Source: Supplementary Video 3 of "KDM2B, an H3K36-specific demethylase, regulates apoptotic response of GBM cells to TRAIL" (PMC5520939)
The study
The authors use short-hairpin RNAs (shRNAs) to knock down chromatin-modifying enzymes, among them the histone demethylase KDM2B, in cultured human glioblastoma cells, and test how the cells respond to TRAIL, a ligand of cell-surface death receptors.

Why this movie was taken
It is one of four live-cell movies pairing two shRNAs (control or against KDM2B) with two treatments (control medium or TRAIL). From the file order and caption, this one is U87MG cells carrying the control shRNA (directed against firefly luciferase), with TRAIL (100 ng/ml) added at t=0. Single panel, greyscale transmitted light, no fluorescent marker, inverted microscope with a 10x air objective, 37 °C and 5% CO2. The supplement states one image per minute for 23 h (the methods say 24 h); the file seems to repeat frames, so the exact time per frame is unsure. No clock is visible; there is a scale bar at lower right, but its label is not legible here.

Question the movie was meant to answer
How do the shape, behaviour and number of control-shRNA cells change, if at all, over the hours after TRAIL is added, and when?

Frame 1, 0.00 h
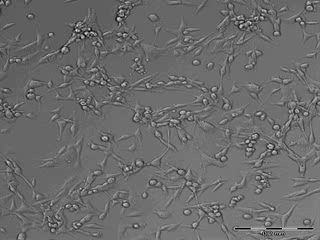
These are U87MG glioblastoma cells, which adhere to the dish through integrins and hold their shape with actin and microtubules. Most are spread as spindles or stars with long processes, joined end to end in cords around open ground, and a few are broad and very flat. The culture is therefore well attached but not confluent, and U87MG is known to gather into such cords and clumps.

TRAIL has just been added. In other work, it clusters the receptors DR4 and DR5, which recruit FADD and caspase-8; caspase-8 then activates caspase-3 directly or through mitochondria. Inhibitors such as c-FLIP, XIAP and Bcl-2 proteins set how much signal a cell tolerates, so sensitivity varies between lines and between sister cells. The control shRNA leaves KDM2B intact, so this movie shows the response against which knockdown is compared.

At t=0 the cells cannot yet have responded. Even so, rounded cells sit singly or piled in knobbly clusters on the cords. The smooth, isolated spheres may be in mitosis or loosely attached; some small, lumpy bodies in the clusters may already be dying. Rounding alone thus cannot be read as TRAIL-induced death; blebbing, shrinkage and failure to respread would be stronger evidence.

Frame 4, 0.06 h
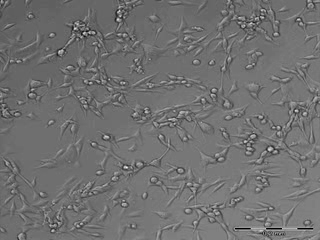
The cells are still attached and motile, and a few are pulling in their processes while others flatten. At the edges of the open ground, one cell of a small star-shaped group detaches from its neighbours and shortens into a compact, oval body. Another draws up at the end of a long cord, and a third separates from the cord beside it. Conversely, the round-bodied cell near the upper clusters becomes more angular, which suggests spreading. Shape change therefore runs in both directions, and the network as a whole persists.

Retraction of this kind needs actomyosin pulling against weakened adhesions, which migration, entry into mitosis or disturbance from adding TRAIL could each produce. Caspase-3 can also drive it by cleaving ROCK1, but in other cells that usually takes longer than a few minutes, and these cells show no clear blebbing or fragmentation. The movement looks large for the labelled interval, so more time may have passed. Death cannot yet be inferred.

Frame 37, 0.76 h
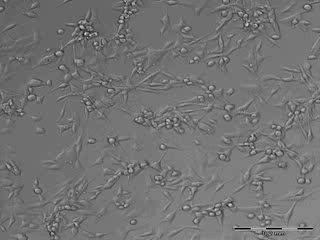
The culture is still remodelling rather than collapsing. Tension from actomyosin and turnover of adhesions probably account for most of this, as cells pull on neighbours, let go and re-anchor. The long cord in the upper part of the culture breaks up, and its cells gather into a small cluster, while several cells in the central cord draw together as rounded bodies. Elsewhere, a star-shaped cell parts from its rounded neighbour and becomes so thin and flat that it is barely visible. That neighbour stays round but keeps a process toward the next clump, so it remains anchored.

Rounding is also partly reversible: a nearby pile of spherical cells loosens, and some of its members take on angular or elongated shapes, so those at least were alive. One round cell on a cord gains a round partner, by division or by arrival. No wave of blebbing or cell loss is visible. TRAIL receptors may already be signalling, but any caspase activation has not yet produced obvious population-wide death.

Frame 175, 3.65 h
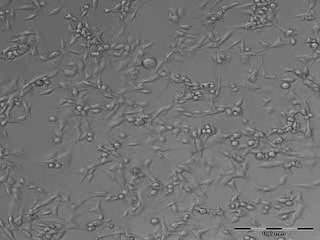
The cells are still alive and rearranging almost three hours later, with no collective collapse. The clearest single-cell change is in the broad, flat cell above the central cord. It draws in to a lens shape by about 1.7 h, becomes a very large, smooth sphere within the next half hour, and has not respread by 3.65 h. Its size suggests a polyploid giant cell. Entry into mitosis could round it this way, as could loss of adhesion or early death, and without visible division or blebbing I cannot choose.

Elsewhere, the dense central cluster loosens as its cells elongate, while others gather into a compact, knobbly clump just beside it that persists. Contact and traction thus continue to build and dismantle aggregates. A few bodies turn lumpy, one of them briefly very dark, so scattered apoptosis is possible. The abundant spread cells suggest that, in most cells, any TRAIL signal is still below the threshold for execution, either held by inhibitors or still accumulating.

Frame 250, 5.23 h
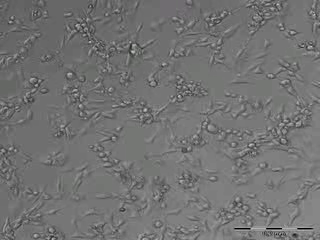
The cells are beginning to lose their spread, aligned form and to draw into aggregates. A measure of how elongated and parallel the cell bodies are starts to fall after about 4 h, while it stays level in the untreated control-shRNA cells of the same study, so this may be TRAIL's first visible effect on the population. The clumps alone are not its mark, because untreated cells clump too. The beaded central cord contracts into a compact mass by about 4.5 h, the row near the lower edge gathers similarly, and a thin strand drawn out between groups at 4.45 h has gone by 5.23 h, as expected if actomyosin tension outpulls weak adhesion.

The giant cell, round for nearly three hours, stays smooth to about 4.9 h, dims, and at 5.04 h bursts into a cluster of bright lobes that tightens into a small lumpy group by 5.23 h. Abnormal, multipolar cytokinesis of a polyploid cell could do this within minutes, as could caspase-driven blebbing; the lobes stay together rather than scattering. Another large cell rounds up in the right-central cluster.

A few small, dark, compact bodies appear from about 5 h, possibly early apoptosis, but spindle cells remain common.

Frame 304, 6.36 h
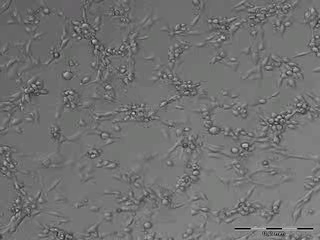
Traction is still sorting the culture into clumps, and one cell makes a better candidate for apoptosis. Below the right-central cords, a rounded cell on a thin cellular strand turns lumpy by about 5.8 h, then shrinks to a small, dark, compact body standing apart from the strand by 6.36 h. Caspase-3 acting on ROCK1 and cytoskeletal proteins could produce this sequence, though without a death marker, detachment with condensation remains only suggestive.

The lobed group left by the giant cell behaves differently: by about 5.5–5.7 h it consists of several bright, rounded bodies tethered by a long process, and by 6.36 h it has been drawn into the adjoining cord among elongated cells. No spray of fragments is seen, so division into several daughters now fits better than apoptotic break-up.

Nearby, a rounded cell joined to a neighbouring clump by a thin tether at 5.61 h lies against that clump by 5.80 h, so rounding there accompanies contact and pulling. The bundle of spindle cells linking two right-central clusters also thins, leaving bright rounded cells beside a small lumpy group. The large smooth cell on the adjoining cord stays undivided. Rounded and clumped cells are more prominent than at the start, but many spindles remain spread, so there is no wave of death.

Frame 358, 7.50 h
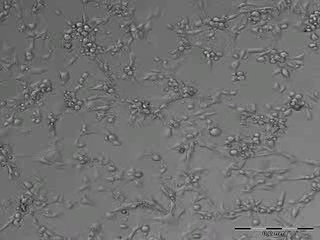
The population is now at its least spread so far: the measure of elongation and alignment is about 15% below its level in the first four hours, while untreated control-shRNA cells keep theirs. Part of the culture is therefore probably responding to TRAIL by rounding or contracting, although many spindle cells remain spread and no mass execution is visible.

The dark, condensed body below the right-central cords is still compact at 6.74 h, but by 6.93 h it looks paler and lies close to spindle cells, and by 7.12 h I can no longer pick it out. It may have reattached, floated off or broken up. A dark cell in the star-shaped group near the centre is another possible sign of damage: it stays compact throughout while its neighbours disperse or elongate around it, though blebbing is not resolved.

The beaded cord beside the large smooth cell breaks up by about 6.9 h, and some of its cells probably join the bright rounded cells, which form a larger clump by 7.31 h. The large cell is left more isolated, still spherical and undivided. Conversely, a big round cell at upper left becomes tapered by 7.50 h, suggesting renewed adhesion.

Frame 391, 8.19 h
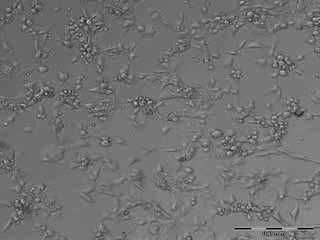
Traction keeps condensing the network, and one cell has probably divided. A solitary round cell left of the lower-right cord stays single until about 7.86 h, is two-lobed by 7.96 h and remains a close pair at 8.19 h. Cytokinesis is the simplest reading, though arrival of a neighbour or a large bleb could look similar. If it did divide, this cell was still cycling eight hours into TRAIL.

Just above it, parallel spindle cells let go of their long axis and converge from about 7.86 h into a star with processes radiating from its hub, while the cord itself shortens into a dense, knobbly row. Actomyosin pulling through cell–cell contacts would explain both. The giant sphere still neither divides nor fragments.

The dark cell in the central star is no longer distinguishable among bright rounded cells, so it was weaker evidence of damage than I suggested. A small upper-right clump turns into many tiny lumps by 8.19 h, possibly blebbing, but population-wide death remains absent.

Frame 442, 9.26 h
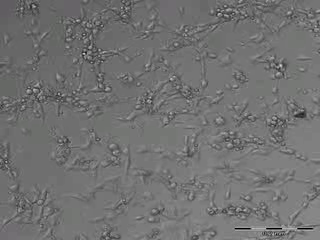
The best sign of a damaged cell is now the large sphere above the right-central cluster. After more than three hours of smooth rounding, its surface turns lumpy at about 8.3–8.4 h and stays scalloped. Cortical contraction probably pushes membrane outward as blebs, which caspase-cleaved ROCK1 would drive. Mitotic blebbing or small cells stuck to its surface remain possible, but it has produced no daughters in almost an hour.

The small upper-right clump keeps its dark-edged lumps, with tiny specks beside it by 9.26 h, so local blebbing or fragmentation remains possible there. The presumed daughter pair looks three-lobed by 8.74 h, so division is less certain.

Most cells still remodel as adherent, living cells do. The upper-left mass loosens into cords, a long thin cell bridge forms near the centre by about 9 h, and the lower-right star is stretched along one axis, though its compact hub persists.

A dark mass beside the right cords enlarges by 8.55 h and persists; it could be condensed dead cells or debris. Any TRAIL killing visible so far remains scattered.

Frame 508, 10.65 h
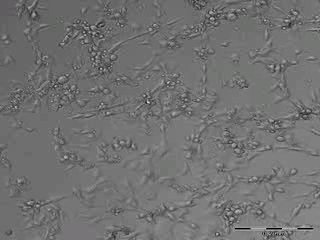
The cells are still adherent and pulling the network into new shapes, but the large scalloped sphere is lost, probably by detaching. After more than an hour of surface lumps it pales and blurs at about 9.5 h and is gone within some five minutes, by 9.6 h, leaving no daughters and no spread cell in its place. Blebbing followed by loss of adhesion is the order expected of an apoptotic cell, so this is a good candidate for death, although passive detachment cannot be excluded.

Elsewhere traction works in both directions. The lower-right row condenses into a compact mound by about 10 h, while the star above it draws out into a long strand. The knobbly clump at upper right partly opens into elongated cells by about 10.2 h, so many of its rounded cells probably respread, which takes working adhesions and cytoskeleton.

The dark mass at the right edge becomes less dense, with spindle processes radiating from it by 10.65 h, so my reading of condensed dead cells or debris is weaker. The left cord splits into knobbly masses with many small lumps, where some apoptosis could be hidden. TRAIL has still caused no obvious mass death.

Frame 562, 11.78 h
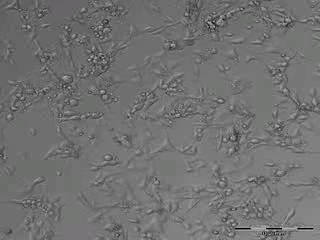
Adhesion is still being renewed nearly twelve hours into TRAIL, as several clumps reopen while others tighten. The isolated knobbly clump right of centre elongates by about 11.2 h and is flat and faint by 11.4 h, which suggests its cells respread rather than died. The lower-right mound likewise loosens from bright rounded cells into spindles, and below the centre a broad triangular cell is stretched between several anchor points from about 11.4 h. Such spreading needs working integrins and actin, so caspases have probably not dismantled the cytoskeleton in these cells.

Elsewhere traction wins: the right-central chain packs into a dense cluster by 11.2 h, partly loosens and stays dark and knobbly, while the cord below it loses its outer end as a separate small clump by 11.8 h. A solitary oval cell beside the cluster becomes a close pair by 10.84 h, possibly dividing, although small bodies nearby make blebbing or arrival of neighbours possible too. Small lumps within aggregates could hide deaths, but no mass killing is visible.

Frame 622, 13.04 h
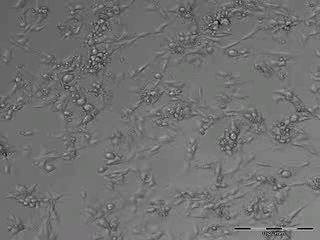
The cells are still exchanging spread and rounded states locally, with aggregation now strongest on the right. There, a star of spindle cells draws in its processes by 12.0 h, becoming a column of rounded cells that packs into a compact clump by about 12.6 h and stays so. The neighbouring right-central cluster also tightens around one large round cell. Actomyosin traction through cell–cell contacts probably drives both; their knobbly surfaces could include blebs, but intact small cells would look similar.

Below them, an oval cell rounds into a sphere by 12.0 h, carries small lumps on its side and remains undivided an hour later. Mitotic rounding, loss of adhesion or early apoptosis all remain possible.

Conversely, rounded cells on the lower-right cords give way to parallel spindles by 13.0 h, suggesting respreading. The broad triangular cell loses its stretched form after about 12.6 h, so its anchorage was temporary. Thirteen hours into TRAIL, there is still no visible mass death.

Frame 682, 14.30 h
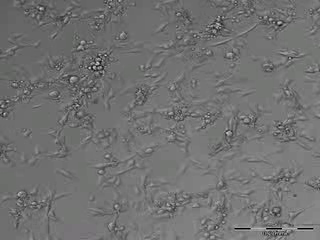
The cells are respreading from one of their tightest clumps, so its compaction was reversible. The right-central cluster loosens from about 13.25 h, and by 13.7 h its lower cells have drawn out into aligned spindles that persist, which suggests renewed integrin adhesion and actin-driven elongation. The large round cell it held stays bright, smooth and undivided; it may be arrested in mitosis or poorly attached, but it shows no clear blebbing.

Nearby, traction acts the other way. An elongated group below the cluster shortens into a compact, lumpy body by 13.25 h and does not respread, while a bundle above draws in around another large rounded cell by 13.7 h. The upper-left cord also parts, isolating a clump of bright round cells.

The lumpy sphere from the previous note can no longer be picked out, probably merged into a neighbouring cluster. A dark, rough-edged round cell stands out at lower right only at 14.3 h, a possible early apoptosis. Spindles remain abundant, so TRAIL has still caused no mass death.

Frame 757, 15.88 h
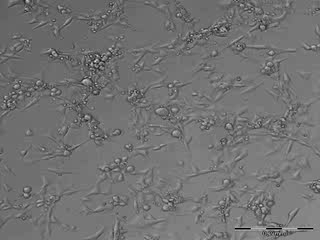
More cells are rounding without obviously dying. Left of centre, an elongated group draws up by 14.83 h into bright spheres, which by 15.88 h have separated slightly but not respread. Near the centre a large cell becomes spherical by about 15.5 h, and a very large oval one stands out beside it only at 15.88 h; it was probably flat and nearly invisible before. At lower right a third cell rounds up by about 15.4 h, with a process still attached. Mitosis, weakened adhesion or early TRAIL-induced death could each do this, and no blebbing is resolved. At lower left, a large round cell has a close partner by 15.88 h, possibly after dividing.

The dark round cell at lower right joins neighbours that pack into a large knobbly clump by 15.35 h, so I can no longer support apoptosis there. The large right-central cell stays smooth and undivided as its aligned spindles disperse; below it, a small dark, lumpy body persists from 15.63 h, a weak apoptosis candidate.

Meanwhile a thin cellular bridge extends over open ground from 15.08 h and lasts, so adhesion and traction still work. Mass death remains absent.

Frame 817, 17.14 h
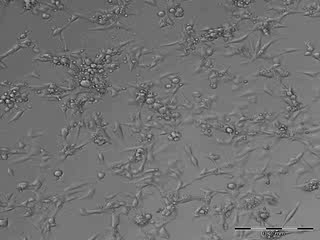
The large sphere near the centre breaks up into similar-sized lobes, and division now seems as likely as death. It has been round for about an hour and a half, is still smooth at 17.10 h, and less than three minutes later is a rosette of at least four bright lobes with no loose fragments. Multipolar cytokinesis of a giant cell could split it this abruptly; caspase-driven blebbing after TRAIL could look similar, so its next shape matters. The huge oval cell beside it is lost within a knobbly chain by 16.51 h, through division or as neighbours pull together around it.

Elsewhere rounding reverses. Many of the bright spheres left of centre give way to elongated, aligned cells by 17.14 h, so they probably readhered, which argues that their rounding was not death. The lower-right clump loosens from about 16.3 h into a flatter, granular group, leaving a large, dark-edged round cell from 16.72 h, perhaps poorly attached or mitotic. A solitary sphere nearby stays smooth throughout, as does the right-central one.

Across the culture the cell bodies are regaining their elongated, aligned form, by now to about the level of the first hours. Any killing stays scattered.

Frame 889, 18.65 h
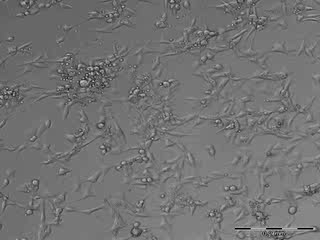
Cells are still dividing more than 17 h into TRAIL, and this interval gives the clearest case. A solitary sphere at lower right stays single to about 18.05 h, becomes lobed at 18.15 h, and is a pair of similar round cells from about 18.3 h, as cytokinesis would produce. It had been round since about 15.4 h, so hours of rounding need not mean death; a slow mitosis or poor attachment before it could explain the delay. To its upper right, a spindle cell rounds up by about 17.9 h, is two-lobed by 18.27 h and becomes angular afterwards, probably another division. A neighbouring spindle draws in to a teardrop by 17.90 h and a smooth sphere by 18.40 h, perhaps entering mitosis.

The lobed giant near the centre resolves into a few bodies that become angular by about 17.8 h and draw out into spindles by 18.15–18.4 h. Respreading favours an abnormal, multipolar division over apoptosis.

The right-central sphere is still bright and round at 18.40 h and irregular by 18.65 h. A dark body hangs at lower right, sharp at 17.9–18.15 h and only a blurred smear afterwards, probably a dead cell floating above the layer. Mass killing remains absent.

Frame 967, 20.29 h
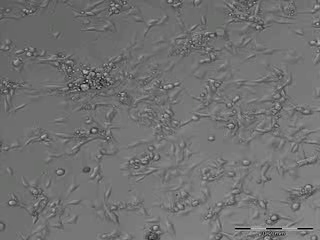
Cells are still completing the division cycle after 18 h in TRAIL. The presumed daughter pair at lower right loses its roundness by 19.2 h and becomes angular among spindles, as daughters readhering after cytokinesis would. Nearby, a lumpy group at the end of a cord tightens into a dark-edged round body by about 19.2 h, which is two-lobed by 19.74 h and a larger and smaller round cell by 20.29 h; division of one cell or separation of two would look alike. The right-central cell, irregular at 18.65–19.1 h, is a smooth sphere again by about 19.5 h, so it can partly change shape without dying or dividing. The smooth sphere at the lower right edge remains undivided throughout, so mitotic arrest or weak attachment is possible.

Signs of damage remain local. The large sphere at the lower edge and its smaller partner become a dark, knobbly cluster, perhaps blebbing or gathered neighbours. At lower left, a dark, round body drifts into focus at about 19.74 h and persists, probably a cell that died elsewhere and is settling. The upper central cord turns into a granular clump, where small lumps could be fragments, though similar clumps have respread.

The large left aggregate contracts under traction, yet spindles remain abundant: no mass execution is visible.

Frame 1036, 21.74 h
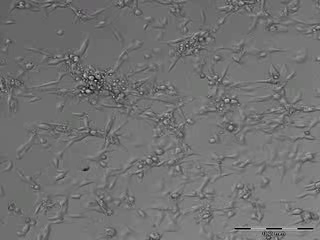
The cells are still dividing and reattaching more than 20 h into TRAIL. A solitary sphere in the open ground right of centre stays single through 20.77 h, is lobed by about 20.9 h, and becomes two cells that flatten and turn angular by 21.74 h, as daughters respreading after cytokinesis would. The smooth sphere at lower right turns oval by 21.51 h and lens-shaped by 21.74 h, which weakens my suggestion of lasting mitotic arrest or poor attachment. At lower left a pale sphere also draws out into a spindle by 21.0 h, so its rounding was reversible.

The dark body beside that sphere behaves in the opposite way and is a strong candidate for a dead cell: it is still round at 20.37 h, collapses to a small, very dark, irregular remnant by 21.00 h, and never respreads. Apoptotic shrinkage fits, but since it settled there already rounded, what killed it is unproven.

Traction gathers rounded cells into a knobbly lower-right clump by 21.26 h, and tightens the upper central one, from which spindles extend. In the left aggregate a large smooth sphere can no longer be told from the packed cells by about 20.8 h. With spindles still abundant, visible killing remains scattered.

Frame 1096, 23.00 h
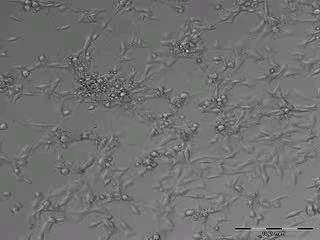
The cells end the movie much as they began it: mostly attached, motile and remodelling. The daughter pair right of centre flattens until barely visible by about 22.4 h, supporting division followed by respreading. The knobbly lower-right clump opens into a loose chain of angular cells from 22.16 h, so most of its members probably kept working adhesions.

Rounding also continues. An oval cell on the left cord becomes a large, smooth sphere by 22.16 h and stays undivided, as does the right-central sphere, now ringed by small lumps. Mitosis, weak attachment or early death remain possible.

The dark remnant at lower left keeps its place to the end; from about 22.7 h it is less dense and an elongated cell touches it, so a living neighbour may be pulling on or engulfing it. The left aggregate becomes more granular, where deaths could hide.

Over 23 h, then, the control-shRNA population passes through a phase of less elongated, more clumped cells, deepest at about 6–8 h, and regains its spread form, with only scattered visible deaths. Inhibitors probably hold caspase activation below threshold in most cells. In the same study's KDM2B-knockdown cells, TRAIL instead leaves nearly all cells rounded by about 12 h.

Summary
U87MG cells grip the dish through integrins, pull on one another by actomyosin contraction and round up when adhesion loosens or mitosis begins. TRAIL can add another cause of rounding: death receptors activate caspase-8 and then caspase-3, which dismantles the cytoskeleton, unless inhibitors hold the signal back.

At 0 h most cells were spread in cords, with some already rounded. After about 4 h the cells became less elongated and more clumped, most so at 6–8 h; they then respread gradually and regained their starting alignment by 16–18 h. Clumping was often reversible at the level of single groups (10–11.4 h, 13.7 h, 22.2 h). Some spheres divided, most clearly at 18.15–18.3 h and 20.9–21 h, and the daughters flattened or turned angular. Possible deaths were few and scattered: a large sphere blebbed from 8.3 h and was lost at about 9.6 h, and a dark, floating cell settled at lower left and collapsed to a remnant by 21 h. At 23 h spindles were abundant, beside a large granular aggregate on the left.

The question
The movie shows a temporary change of shape but no population-wide death. A measure of cell elongation and alignment fell by about 15% from 0–4 h to 6–8 h and then recovered fully. In the untreated control-shRNA movie it stayed within about 6% of its mean, although those cells also gathered into clumps, so clumping is not evidence of TRAIL action but the dip may be. In KDM2B-knockdown cells given TRAIL it fell by more than a quarter and did not recover: many cells were round and lumpy by 4 h and almost none were spread by about 12 h, whereas knockdown cells without TRAIL stayed spread. The control-shRNA cells therefore largely withstood TRAIL, in keeping with another study in which TRAIL alone was not a potent killer in live imaging of glioblastoma cells (PMC6879621). Cell number is not resolved, scattered apoptosis could be missed without a death marker, and there is one movie per condition, with different starting densities.

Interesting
1. The early loss of elongation followed by recovery could mean that sensitive cells rounded or died while resistant ones respread and divided, or that most cells rounded briefly and recovered. I am fairly sure of the dip, but not that TRAIL caused it. Tracking single cells with a caspase-8 reporter in replicate wells, with and without TRAIL, would distinguish these.

2. Giant rounded cells stayed smooth for one and a half to three hours or more and then became lobed within minutes (5.04 h, 8.3 h and 17.14 h). The lobes of the first were drawn into a cord and those of the third became spindles, which suggests multipolar division of polyploid cells; the second blebbed for an hour and was lost, more like apoptosis. I am confident of the lobing, less so of each cause. A fluorescent histone with a caspase-3 sensor would separate them.

3. Cells still divided and readhered after 17 h in TRAIL. Low receptor levels or strong inhibitors could protect them, or the ligand may have decayed; that it was inactive from the start is unlikely if the knockdown wells received the same batch. I am confident of division, not of its cause. Giving fresh TRAIL late while tracking lineages would test this.

